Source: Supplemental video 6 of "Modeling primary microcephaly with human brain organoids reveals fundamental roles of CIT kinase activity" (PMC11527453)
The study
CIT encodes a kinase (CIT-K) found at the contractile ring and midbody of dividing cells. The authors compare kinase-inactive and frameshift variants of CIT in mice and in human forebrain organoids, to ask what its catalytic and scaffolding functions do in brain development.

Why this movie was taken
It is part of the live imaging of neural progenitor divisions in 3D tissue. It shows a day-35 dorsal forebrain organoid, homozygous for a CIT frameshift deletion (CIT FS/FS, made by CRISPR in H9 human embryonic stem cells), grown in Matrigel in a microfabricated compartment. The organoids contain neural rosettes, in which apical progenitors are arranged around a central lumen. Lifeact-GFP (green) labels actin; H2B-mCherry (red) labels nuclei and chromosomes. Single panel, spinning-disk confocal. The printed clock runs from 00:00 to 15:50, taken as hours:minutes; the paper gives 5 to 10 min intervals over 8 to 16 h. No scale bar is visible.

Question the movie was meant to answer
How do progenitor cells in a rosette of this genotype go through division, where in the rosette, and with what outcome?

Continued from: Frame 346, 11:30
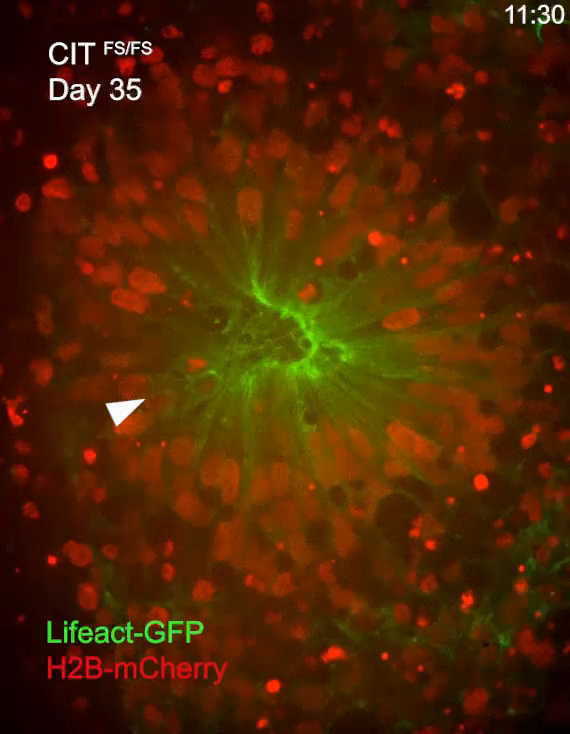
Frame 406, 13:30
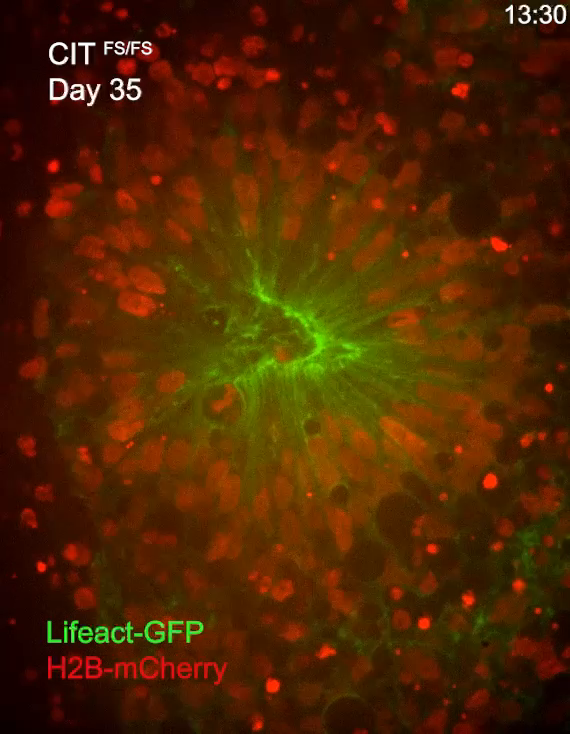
The arrowhead progenitor's two daughters stay separately bounded for a short while, and one then rebuilds an interphase nucleus. At 11:40 two Lifeact compartments still meet at the bright apical focus. The dimmer sister's compartment shrinks at 11:50 and has left the plane by 12:00. The other daughter's chromatin is a compact bar at 12:00, C-shaped at 12:10, two-lobed at 12:20–12:40 and a smooth oval by 12:50, slightly farther from the lumen by 13:30. This fits decondensation and early G1 basal movement. Its H2B signal stays at about 55–65% of the metaphase plate's, which suits one chromosome set better than two, so its lobes need not mean fusion. One plane is a weak test, however, and because the sister is lost, later furrow regression cannot be excluded.

A new progenitor is in mitosis nearby: by 13:20 it has rounded against the lumen, bordered by Lifeact, with a bent band of chromatin, probably prometaphase or a forming plate. The cell across the belt stays round with compact chromatin to about 11:50; only a small mass farther from the lumen remains to 12:30, so its outcome is unresolved.

Among outer nuclei, the dense round body that had persisted for over 12 h dims from 12:40 and is gone by 13:10, consistent with corpse clearance, though it may have left the plane.

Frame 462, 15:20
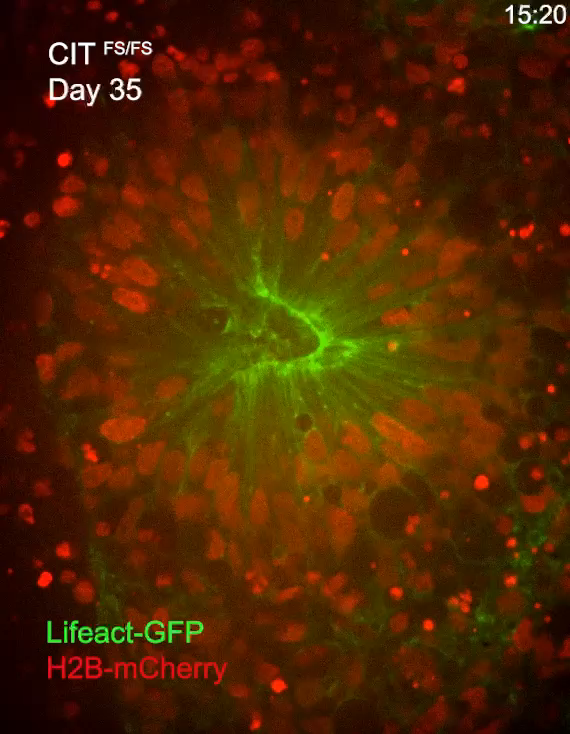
The mitotic progenitor beside the lumen aligns its chromosomes. Its bent band straightens into a plate at 13:40–13:50 that points toward the lumen, then becomes hooked at 14:00 and a broad, ring-like disc at 14:10. From 14:10 the rounded profile is clearly smaller; by 14:50 it has about two-thirds of its early diameter. From 14:40 to 15:10 it holds a compact mass with roughly 60% of the plate's H2B signal, fading at 15:20. One daughter of a division along the viewing axis would look like this, but so would a round cell sliding out of focus. No sister set or furrow is seen, so its outcome stays open.

A dying cell's remains are handled nearby, possibly by engulfment. A dense H2B body appears among the nuclei at 13:50 and gains a Lifeact cap by 14:10. By 14:20 a similar body lies about two nuclear widths nearer the lumen with a bright Lifeact tail on its basal side. From 14:30 to 15:10 a Lifeact shell surrounds it, unevenly, while it creeps toward the lumen; at 15:20 the shell is weak but the H2B core is little changed. A neighbour pushing and then wrapping a corpse would produce this, and so would an apoptotic fragment with its own contracting cortex. Nothing links this death to a failed division. The apical belt still encloses the lumen.

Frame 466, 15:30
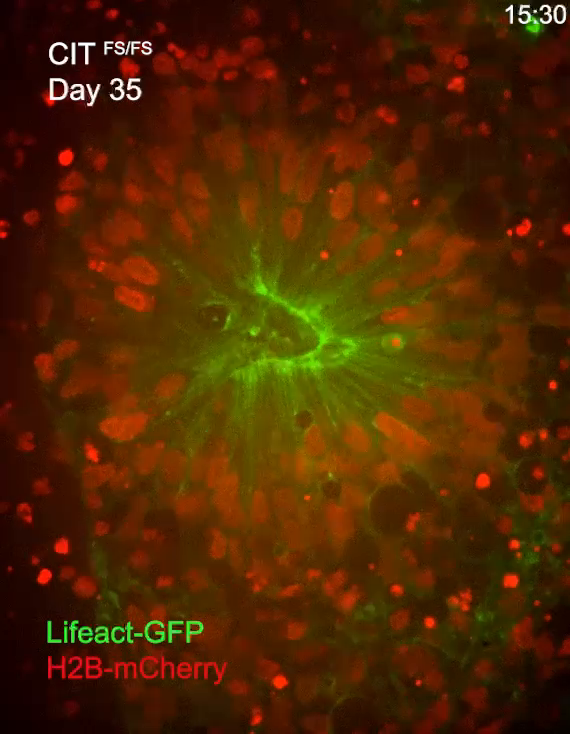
The small corpse in the progenitor layer, the one followed from about 14:00, again shows a clear actin shell. By 15:30 its compact H2B core sits inside a faint, round Lifeact halo like the one seen from 14:30 to 15:10, after a weak moment at 15:20. A shell that dims and returns over an hour could be actin reassembling around a phagosome in a neighbour, or the cortex of a shrunken cell fragment moving through the focal plane. In other cells a phagosome's actin coat usually lasts only minutes, so the long duration leaves the fragment's own cortex at least as likely; uptake by a neighbour is not shown. Nuclei across the rosette soften slightly, so a small change in depth may have helped reveal the halo.

On the other side of the lumen, a round cavity also gains a clearer Lifeact edge, probably for the same reason. The apical belt persists and no progenitor shows a plate, anaphase or furrow, so cytokinesis without normal CIT gets no new test.

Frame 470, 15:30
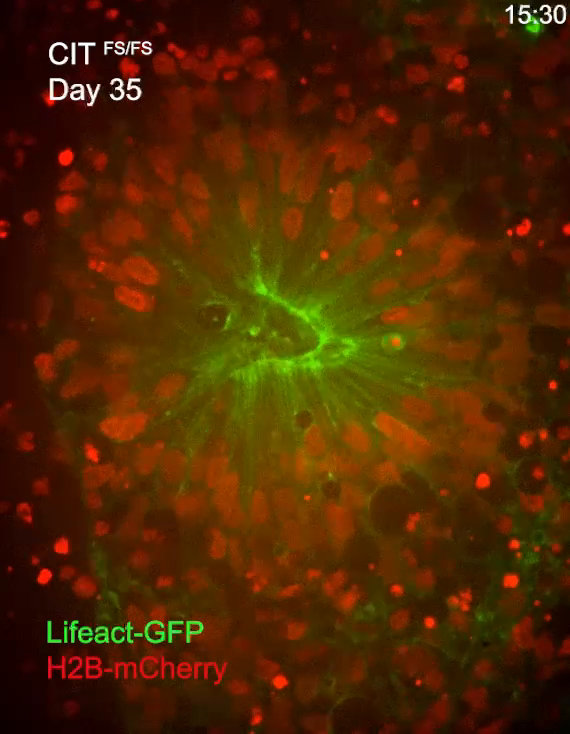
The rosette has not advanced: the clock still reads 15:30, so no biological time has passed. The small H2B body beside the lumen keeps the same Lifeact halo, but this is the same observation rather than further evidence that the halo is stable. It still cannot separate a corpse inside a neighbour's phagosome from a shrunken apoptotic fragment with its own cortex. A later time point could help: continued shrinkage and dimming of the H2B core within the halo would fit digestion after uptake, though drift out of focus could look similar.

The apical belt, the radially stretched nuclei and the dense H2B bodies at the outskirts are likewise unchanged, which says nothing about how fast dead cells are cleared. No progenitor is in a recognizable plate, anaphase or furrow at this time. Furrowing without normal CIT has been seen in the first and the arrowhead divisions, but whether those daughters finished abscission remains open.

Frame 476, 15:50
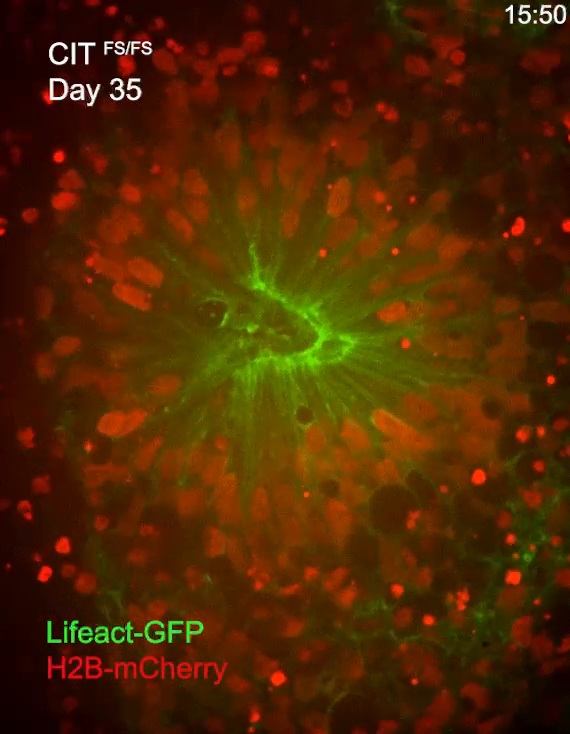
The corpse beside the lumen loses its actin halo within one 10 min step. At 15:30 Lifeact rings the H2B core, but by 15:40 the core is bare, and by 15:50 it sits slightly farther from the lumen while neighbouring nuclei barely move. A phagosome that has shed its actin coat, in a neighbour that took the corpse up, could look this way. So could a fragment whose cortex broke down after an hour, or a small change in depth. The core has not shrunk or dimmed, so digestion is not shown.

At the outskirts, Lifeact between dense H2B bodies strengthens by 15:50, perhaps from motile or blebbing cells.

The apical belt persists and no progenitor is clearly dividing. The recording thus ends having shown that progenitors of this genotype can round up, align chromosomes and, in two clear cases, separate them side by side at the lumen and form an actin boundary between the daughters. It shows neither completed abscission nor a confirmed binucleate cell.

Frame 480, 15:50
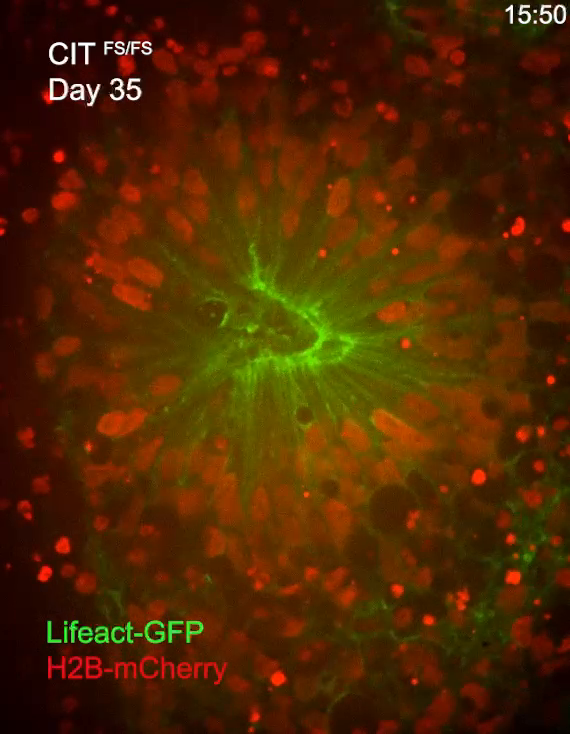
The rosette has not advanced: the clock still reads 15:50, so no biological time has passed. The bare H2B core beside the lumen, the apical Lifeact belt, the radially stretched nuclei and the actin among the outer dense bodies are all as they were. Their stillness therefore cannot show whether the corpse is being digested, or whether the outer actin belongs to motile or blebbing cells.

The recording ends here with abscission unresolved. Progenitors of this genotype kept a polarized lumen, entered mitosis and, in the first and arrowhead cells, separated their chromosomes into two actin-bounded daughters. In each case one daughter's nucleus was then lost from the plane, so no pair could be followed to lasting separation or to fusion into one binucleate cell. The deaths seen inside and outside the rosette could not be traced back to a particular division. A link from CIT loss through failed abscission to cell death, as proposed from other work, is compatible with this movie but not demonstrated by it.

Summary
The rosette is a polarized neuroepithelium: progenitors anchor to an actin-rich lumenal surface, stretch radially and round up beside the lumen to divide. The first progenitor went from plate (00:00) to two chromosome sets (00:30) with a Lifeact boundary between them from 00:40 to about 01:40; one daughter nucleus then moved basally. Another cell's plate turned at 03:30–03:50, and a bar lay at its basal side at 04:20 before it was lost. The arrowhead progenitor condensed by 09:30, held a plate at 10:00–10:50, entered anaphase at 11:00 and formed two Lifeact-bounded daughters at 11:20–11:40; one rebuilt a smooth nucleus by 12:50 while its sister left the plane. Further rounded cells with condensed chromatin (01:50, 04:10, 10:40, 13:20) had no resolved outcome.

Between divisions, nuclei shifted modestly and the apical belt persisted. Lifeact signal rose by about 40% over the movie both in the belt and across the field, so the belt's late brightness is not a specific strengthening. Dense H2B bodies, probably dying cells, persisted mainly at the outskirts, one for over 12 h. One in the progenitor layer carried a Lifeact shell from 14:30 to 15:30 and was bare by 15:40.

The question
The movie answers this in part. Progenitors divide at the lumen, although the arrowhead cell began condensing slightly farther out. Rounding, alignment, segregation and furrowing all occur in this genotype: two divisions are clear (00:00–01:10 and 09:30–11:40), both with daughters side by side and an actin boundary between them. The arrowhead cell took about 90 min from condensation to anaphase, similar to the arrowed cell in the CIT+/+ companion movie (about 90–100 min), so no delay is evident from these single cells. The final outcome is not established. No midbody is resolved, one sister of each pair left the plane, and no binucleate cell is confirmed. The nuclei that could be followed carried about 55–65% of the plate's H2B signal, closer to one chromosome set than two, though one plane is a weak test. Effects of CIT loss on abscission or death cannot be assigned from this movie.

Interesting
1. Round cavities lacking both markers become more conspicuous over time, and one beside the lumen gains a Lifeact rim. They could be vacuoles, swollen cells or spaces left by dead cells. Similar cavities also accumulate in the CIT+/+ companion movie, so they are probably not specific to this genotype. Full z-stacks with membrane dye, ZO-1 and cleaved caspase-3 staining would help.

2. The plate that turned from steep to nearly parallel to the apical surface (03:30–03:50), followed by a bar at the basal side (04:20), suggests a division that would place one daughter basally. I am moderately sure the plate reorients, less sure that the bar is an anaphase set. Spindle and centrosome markers, tracked in 3D beside isogenic controls, would test this.

3. In both clear divisions the actin boundary ran to the lumenal actin, and in the arrowhead cell it met a bright apical Lifeact focus (10:20–11:50). This is where the bridge is expected, because neural stem cells furrow from basal to apical (PMC9603694). That furrowing looks intact is moderately certain; whether the bridge is stable without CIT is unknown. A midbody marker and a membrane label, followed for several hours in 3D, would separate abscission from late regression.

